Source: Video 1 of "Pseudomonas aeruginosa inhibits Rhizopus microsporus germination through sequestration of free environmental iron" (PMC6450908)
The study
The authors ask whether bacteria, including Pseudomonas aeruginosa, and the products they secrete affect the spores of Rhizopus microsporus, a mould that causes mucormycosis. Spores are incubated with live bacteria or with sterile bacterial culture supernatant and followed by microscopy and growth measurements.

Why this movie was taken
It is the medium-only control for a paired movie in which spores are kept in 50% P. aeruginosa supernatant. Here R. microsporus spores (a clinical isolate is used for most experiments) are in 50% Sabouraud (SAB) broth and 50% LB broth, with no bacteria or supernatant. Single panel, greyscale, apparently transmitted light (mode not stated); no fluorescent marker is described. Inverted Zeiss AxioObserver, 20x, 37 °C with humidity. One image every 10 min; the printed clock appears to be hours:minutes and runs from 00:50 to 11:00 (62 frames). Scale bar 10 µm.

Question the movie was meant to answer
How do the size and shape of the spores change, if at all, over about 11 h in control medium, and when?

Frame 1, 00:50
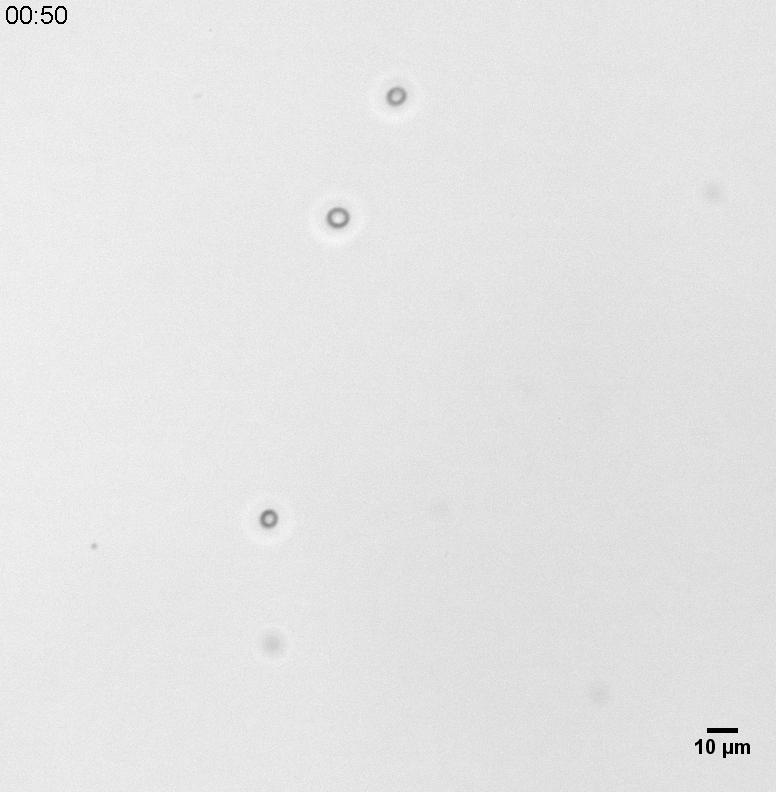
Three sporangiospores of *Rhizopus microsporus* rest in rich medium at 37 °C, each still a compact, ungerminated cell. A sporangiospore is an asexual dispersal cell: a tough, layered wall encloses dehydrated, metabolically quiet cytoplasm with stored reserves. In other work on Mucorales, water, usable sugar and nitrogen, and warmth break dormancy. The spore takes up water, restarts respiration and protein synthesis, and swells isotropically as new wall is laid down all round; in *R. delemar* in Sabouraud broth this takes the spore from about 5 to 13 µm over 4–6 h (PMC6158513). Growth then polarises, with secretory vesicles directed to one site, and a germ tube emerges and becomes a largely aseptate hypha. In mucormycosis, this switch turns an inhaled spore into a tissue-invading filament.

This control, free of bacterial products, tests whether and when the spores take those steps in SAB/LB alone, giving the baseline against which any effect of *P. aeruginosa* supernatant can be judged.

At 00:50 the spores are round to slightly oval, roughly 6–7 µm across, with smooth outlines and no germ tube. Their dark rims come mostly from refraction at the cell edge, so they do not measure wall thickness. The upper two look slightly larger than the lower one, which could be natural variation or early swelling; the unrecorded first 50 minutes leave that open. Fainter bodies lack the ringed outline of a spore and cannot be identified from this image.

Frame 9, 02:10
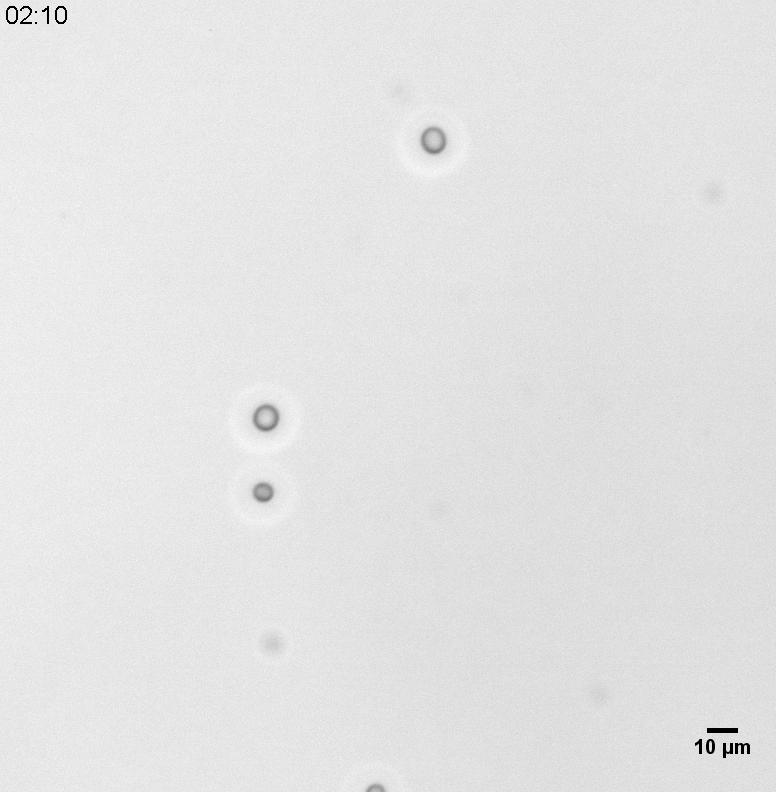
The spores have begun isotropic swelling, the first visible step of germination, and none has polarised. The clearest case is a spore that settled above the small one by 01:20 and stayed close by: it remains round and widens step by step from about 7.4 to 8.8 µm by 02:10, roughly 65% more volume if spherical. The uppermost spore, present since 01:30, is oval and turns in place, yet it also widens from about 7.8 to 8.8 µm. The small spore, the only one followed from the start, gains only from about 6.0 to 6.7 µm in 80 minutes, around 40% by volume. Its steps nearly all go the same way, so it is probably swelling as well, but more slowly; the spores may not be waking in step. Water uptake driven by osmolytes, with the wall loosening and being extended all round, would explain this even growth.

The spores are non-motile, so their shifts are passive drift in the medium. The first upper two were lost by 01:00, so the present larger spores cannot safely be matched to them. The faint bodies hold fixed positions without enlarging, so they are more likely debris or marks in the optics than spores.

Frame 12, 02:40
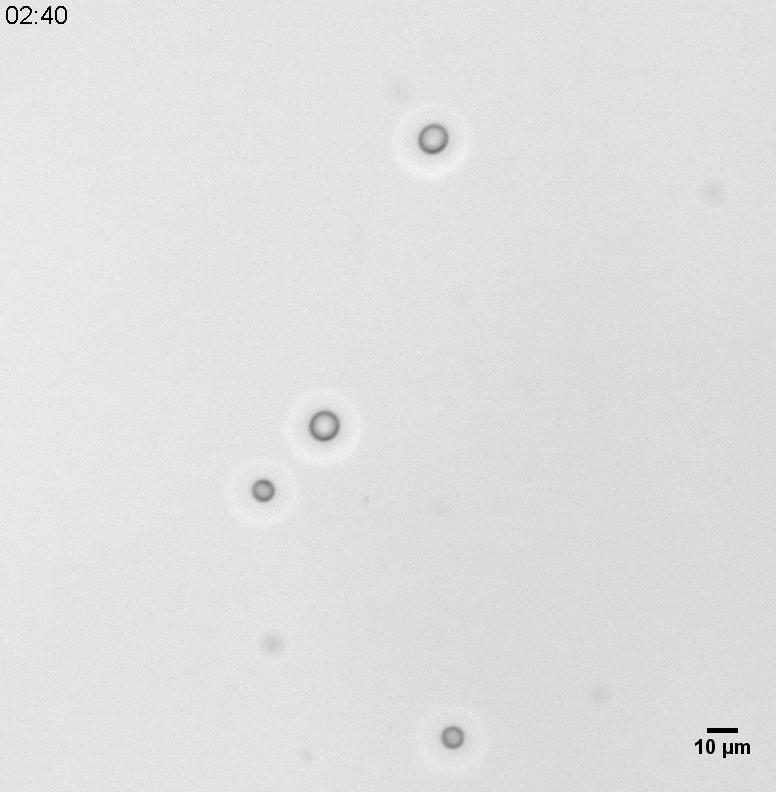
The spores are still swelling isotropically, and with several growing together the case for true germination growth is now stronger. The larger spore next to the small one widens steadily from about 8.8 to 10 µm, roughly a 50% gain in volume in 30 minutes if spherical, and the uppermost spore reaches a similar size. The small spore widens at each step too, to about 7.5 µm, a gain of some 40% in volume; it is now growing nearly as fast in proportion, having gained no more than that in the preceding 80 minutes.

A dry spore can take up water quickly, but its outlines stay smooth and rounded through this sustained expansion, so turgor is probably stretching a wall that is being loosened and supplied with new material over the whole surface. No spore bulges at one site, so none has visibly polarised.

The larger neighbour was carried about 17 µm sideways after 02:30 while the small spore stayed put, so the former is not firmly attached. Another spore of about 7.5 µm has drifted in.

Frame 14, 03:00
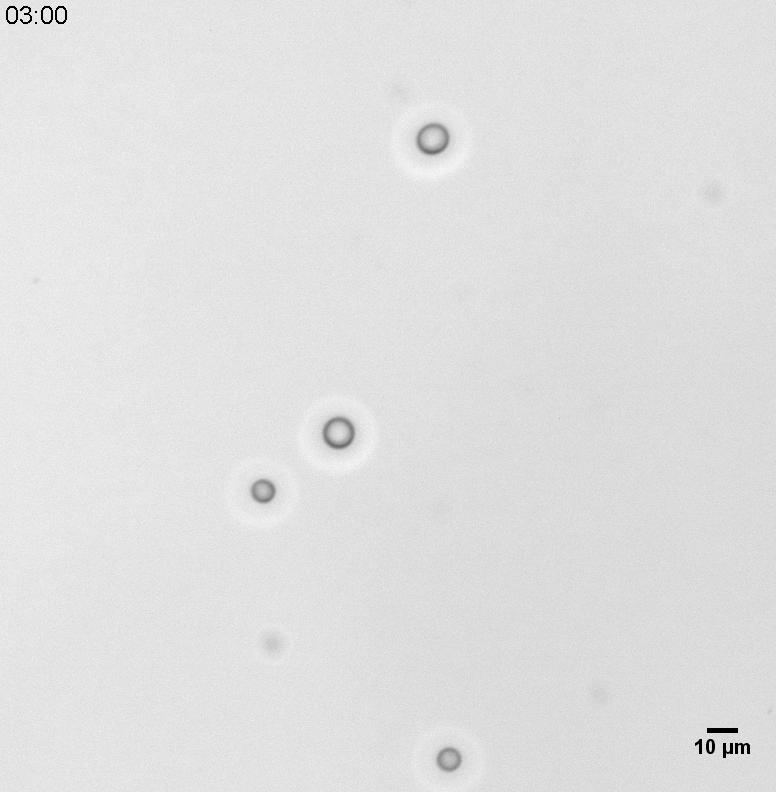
The spores are still in isotropic swelling, and the smaller ones are following the same course from a lower starting size. The larger neighbour widens from about 10 to 10.5 µm and the small spore from about 7.5 to 8 µm, gains of roughly 15% and 20% in volume if spherical. The lower spore also reaches about 8 µm. Each step is near the measurement limit, but all continue the earlier trend.

All outlines remain smooth and no bulge appears, so wall extension is probably still spread over the whole surface. The larger spores look paler inside than the small ones; hydration may have diluted their cytoplasm and lowered its refractive index, although size and focal height could do the same.

The larger neighbour wanders back and forth while the small and uppermost spores hold position, so it remains loose and none has clumped.

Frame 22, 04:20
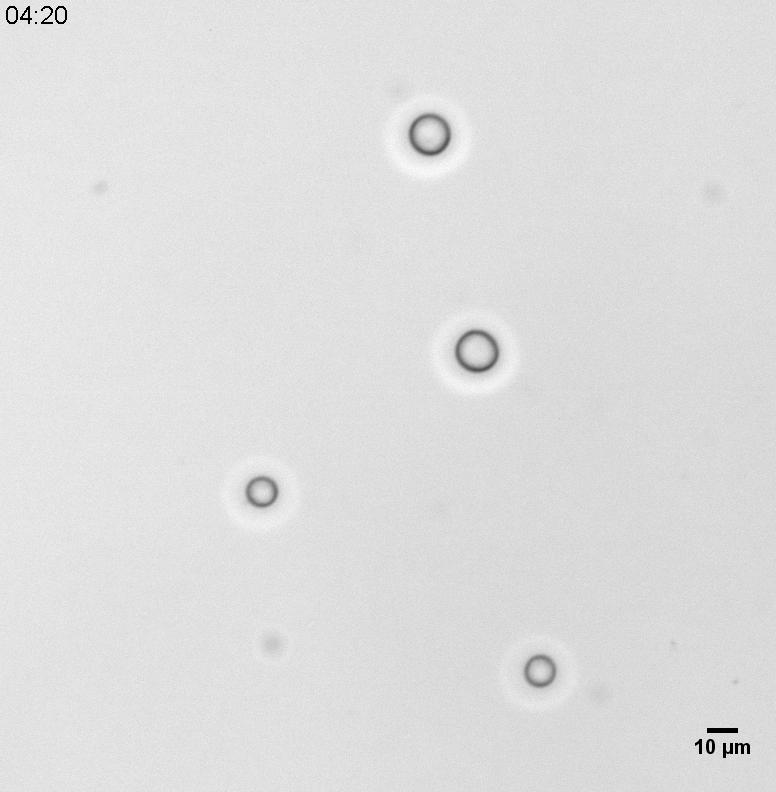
The spores continue to swell isotropically, and all four have rather more than doubled in volume in 80 minutes if spherical. The wandering larger spore widens from about 10.5 to 14 µm, the uppermost reaches about 13.8 µm, and the small and lower spores go from about 8 to 10.5–11 µm. Growth is gradual, without a visible burst or pause, and near-exponential: each spore now doubles its volume in about 60–70 minutes whatever its size. The small spore holds more than five times its volume at 00:50, so biosynthesis is probably adding to water uptake, since simple rehydration would be expected to slow as the spore filled. Surface areas have risen by around 70–80%, which probably requires new chitin- and chitosan-containing wall as well as stretching.

The small spores now match the large ones at 03:00 in size and have paled similarly, so the paling seems to go with swelling. Because both sizes now grow by similar proportions, their difference must come from a smaller starting size, a later start or both; the small spore's slow first 80 minutes points at least partly to a later start.

No germ tube has emerged; visible polarised growth has not begun. The wandering spore has drifted about 50 µm without joining another.

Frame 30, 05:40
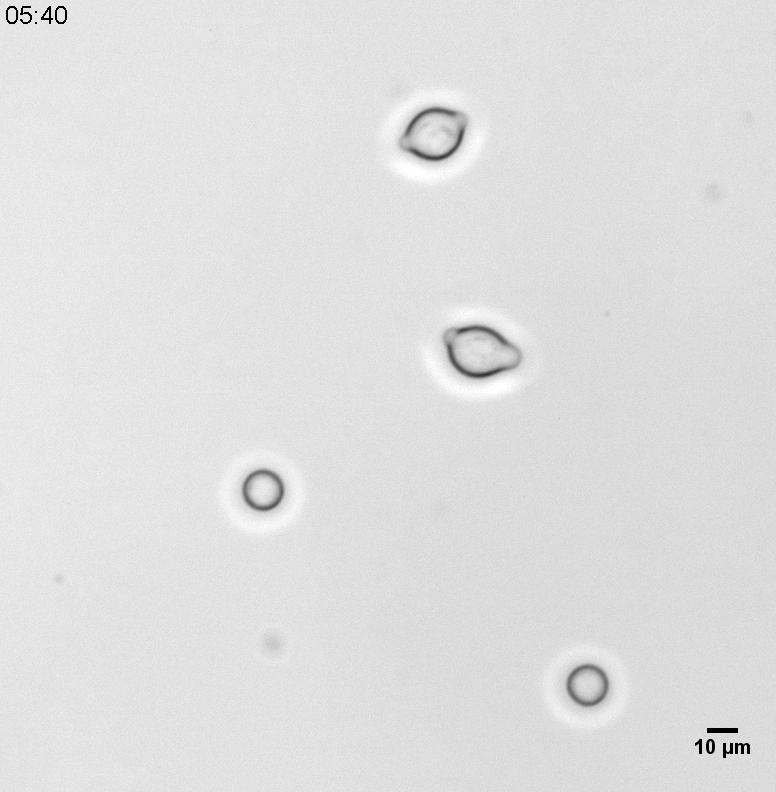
The two larger spores have switched from isotropic swelling to polarised growth and are putting out germ tubes, each at two roughly opposite sites. The formerly wandering spore goes first: slightly asymmetric at 04:50, egg-shaped at 05:00 and pointed by 05:10, with a second, smaller bulge by 05:30. The uppermost is still round at 05:00 and has two tips by 05:40. Both are now about 24 µm by 17 µm, so the bodies also kept widening. Secretory vesicles and actin are probably being directed to these sites, focusing wall synthesis there. The paler tip rims could reflect thin new wall, or simply weaker refraction. Granular contents become visible as polarity appears, probably organelles and vacuoles.

The two smaller spores still swell evenly, from about 10.5 to 13.4 µm, again doubling in volume. They reach the large spores' 04:20 size about 80 minutes later and are likewise round, consistent with polarisation following a size threshold, though a later start would look the same. The wanderer now holds position, so it may have adhered.

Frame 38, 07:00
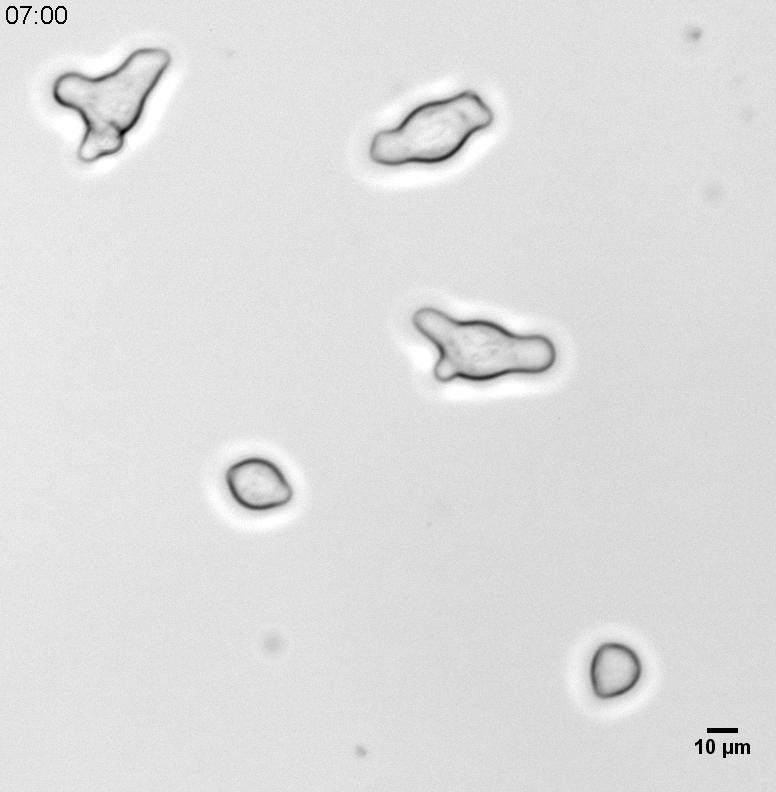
The two older germlings are now extending their germ tubes, while the two smaller spores have themselves begun to polarise. The uppermost lengthens from about 24 to 41 µm tip to tip and the former wanderer to about 47 µm, its longer tube advancing roughly 11 µm in 80 minutes. These tubes are broad and blunt, so wall synthesis is probably focused over a wide cap. The wanderer adds a third outgrowth by 06:50, so existing tips have not suppressed new polarity sites.

The smaller spores stay nearly round until about 06:30, when both are about 16 µm, and become clearly asymmetric at about 06:40 and 06:50. By 07:00 one is lemon-shaped with two opposite points and the other has a single corner. They therefore polarise at almost the size at which the larger spores did, about 16–17 µm, but some 80 minutes to 2 h later. This strengthens the size-threshold idea without excluding a later start. In *Mucor circinelloides*, too, smaller spores swell for longer, to about the size of the larger ones, before sending out germ tubes (PMC3116813).

A three-armed germling drifts in from 06:10, turning freely. The line across one arm's base may be overlapping wall rather than a septum.

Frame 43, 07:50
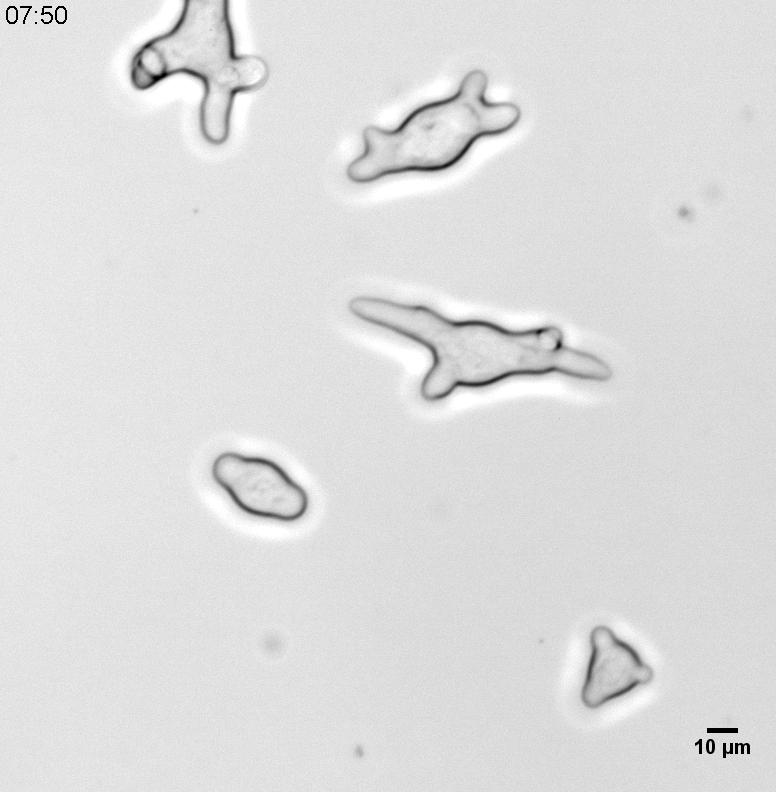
The older germlings are moving from broad outgrowths to narrower, faster tip growth and are multiplying their tips. The former wanderer lengthens from about 47 to 88 µm tip to tip, each main tip advancing roughly 20 µm in 50 minutes, about three times its earlier rate. One blunt end narrows from 07:20 into a slim tube, leaving a shoulder where a second outgrowth appears by 07:40. Vesicle delivery has probably focused onto a smaller apical patch, so the same supply of new wall drives faster extension. The uppermost instead forks both ends, one by about 07:20 and the other by 07:30, ending with four tips; biosynthesis may now exceed what two tips can absorb.

The smaller spores polarise further: the lemon-shaped one elongates from about 25 to 34 µm, while the other adds a second corner and then a third.

In the three-armed germling, the feature at one arm's base grows outward as an overlapping branch, so it does not look like a septum.

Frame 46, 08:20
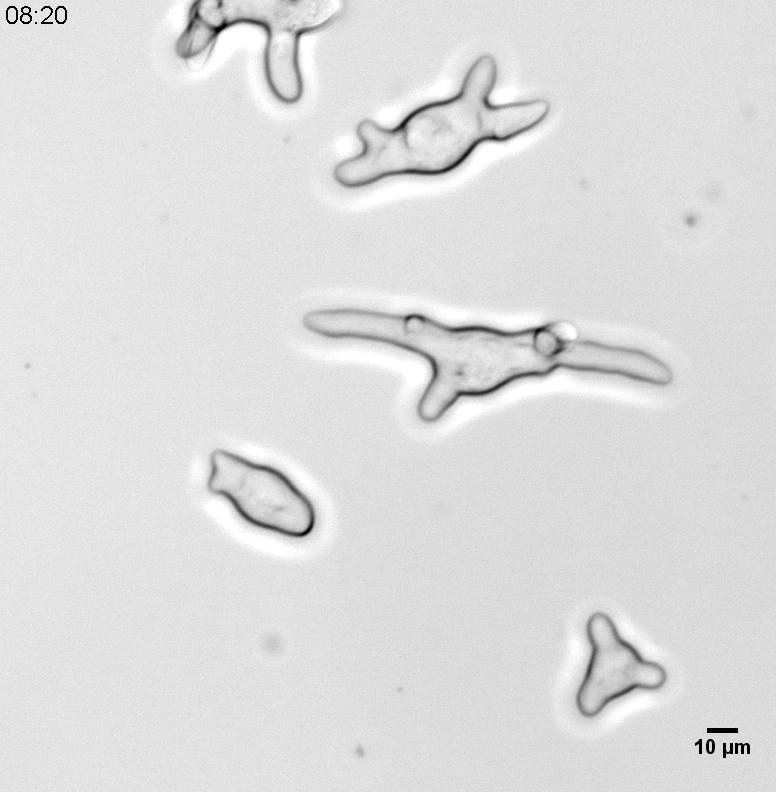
The oldest germling is now growing mainly by fast apical extension while it also starts new tips along its sides. The former wanderer lengthens from about 88 to 121 µm tip to tip, its two main tips together advancing about 1.1 µm/min, up from roughly 0.8. Vesicle supply to each apex is probably still rising, though a slight roll of the cell could expose extra length. The shoulder outgrowth enlarges out of focus, and a slight bump on the opposite tube becomes a distinct bud, so both lateral sites look like true branches rather than wall ripples.

The uppermost germling reaches about 73 µm. Its four tips grow unequally, one by some 10 µm, suggesting uneven wall supply. The large rounded feature in its body from 08:10 could be a vacuole or an outgrowth seen end-on.

The smaller spores repeat this course: the lemon-shaped one reaches about 43 µm as one end flattens, then forks, while the other's three corners become short arms. Forking of broad tips thus recurs without bacterial products.

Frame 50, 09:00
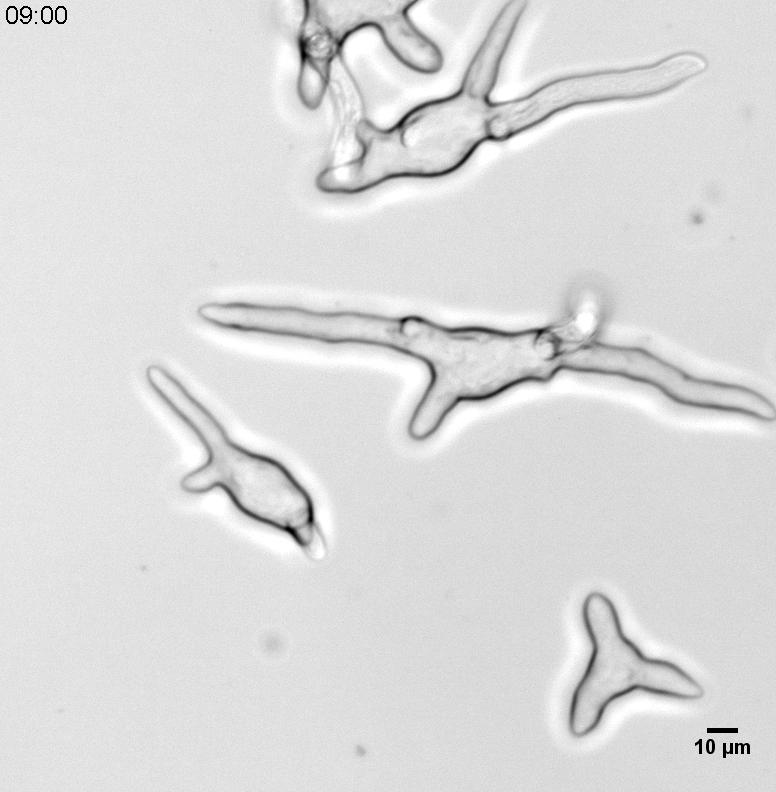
The germlings are concentrating growth into a few dominant, accelerating apices, while their spore bodies hardly enlarge. The former wanderer lengthens from about 121 to 190 µm, each main tip advancing about 35 µm, but its broad third arm gains only about 6 µm. Its shoulder outgrowth also keeps lengthening, rising out of focus as an enlarging bright blur, so it is a third active tip whose length cannot be read. In the uppermost, one tip advances over 50 µm, its 10-minute steps rising from about 7 to 18 µm, and its fork partner also lengthens, while a tip at the other end gains about 6 µm. This strengthens the idea of unequal wall supply: vesicles made throughout the shared, probably coenocytic cytoplasm may be drawn mostly to the fastest tips.

The lemon-shaped germling follows suit: one fork prong narrows from 08:30 and extends about 35 µm, the other about 8 µm, and a new tip emerges at the opposite end by 08:50. The three-cornered one also begins to favour one tapered arm.

The three-armed germling's tube now crosses the uppermost's end in another focal plane, so this is overlap, with no evidence of fusion.

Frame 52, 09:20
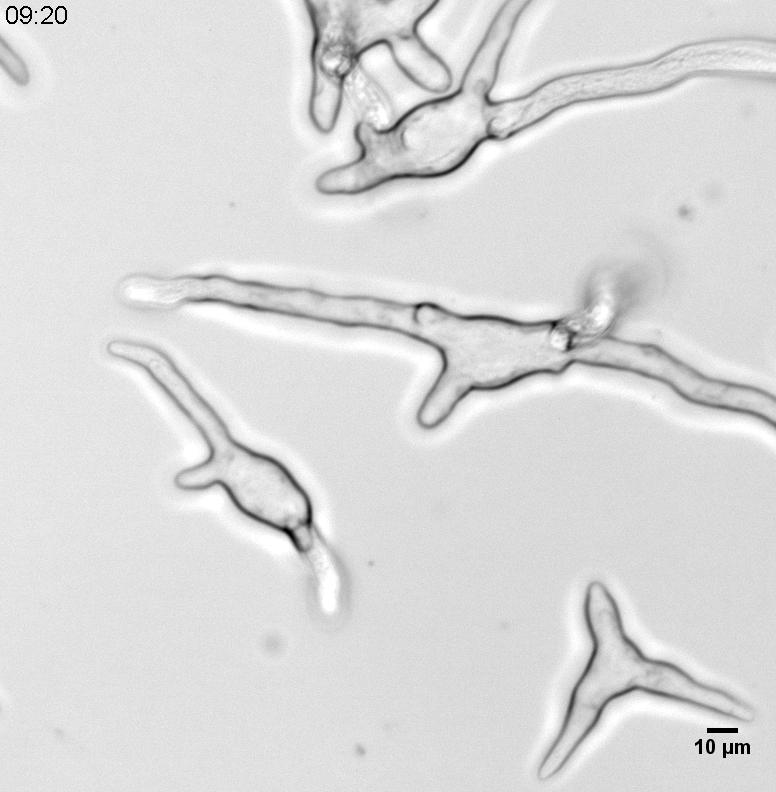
The germlings remain in fast apical growth, and the two younger ones now each have two fast-growing tips. The former wanderer's free tip advances about 31 µm in 20 minutes (about 1.5 µm/min, up from about 0.9), while its broad third arm barely lengthens. One tip of the uppermost gains about 20 µm in 10 minutes before leaving view. Acceleration fits a growing cytoplasm that supplies more wall material to a few apices.

The lemon-shaped germling's newest tip extends about 18 µm, most of it after 09:10, while the older long prong gains about 15 µm, mostly before then. That could mean shifting supply, but tilt out of focus makes it uncertain. The three-cornered germling now extends two arms by 18–19 µm and the third by only about 4 µm, revising my view that it favoured one. The formerly blunt lower arm tapers by 09:10 and then speeds up, again linking a narrow apex with fast extension.

The three-armed germling's tube has moved off the uppermost's end, supporting overlap rather than fusion.

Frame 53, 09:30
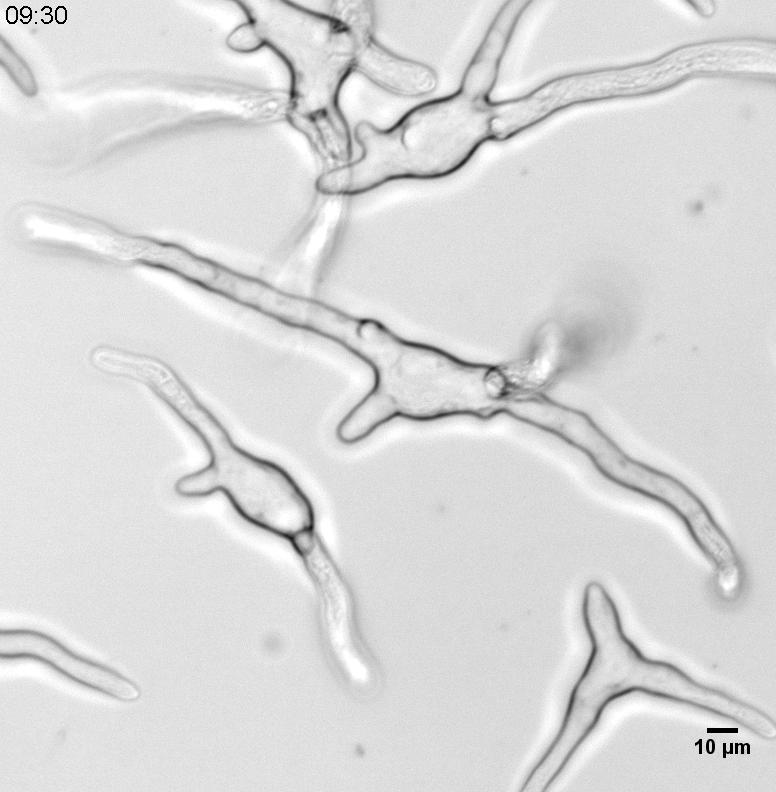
The germlings are still feeding a few dominant apices while neighbouring arms nearly stall. The former wanderer's free tip gains about 20 µm measured from the small side bud on its tube (2 µm/min, up from 1.5), and its broad third arm hardly changes. Its opposite main tip is back in view but lies only some 25–30 µm farther out than at 09:00, against about 50 µm for the free tip, so even the dominant apices are unequal. The uppermost's two blunt prongs and the three-cornered germling's short arm stay put, although the latter's two tapered arms each add at least 8 µm before reaching the edge of view.

The lemon-shaped germling's newest tube gains about 26 µm and its older prong about 6 µm. That favours wall supply shifting to the newer apex, although the new tube levelling into focus probably exaggerates its gain.

The former wanderer shifts about 20 µm and turns as a rigid whole, so my suggestion that it had adhered now looks wrong, at least for firm attachment. The three-armed germling also rolls, exposing long tubes that cannot be counted as new growth. One passes across the uppermost's intact prong, again overlap without visible fusion.

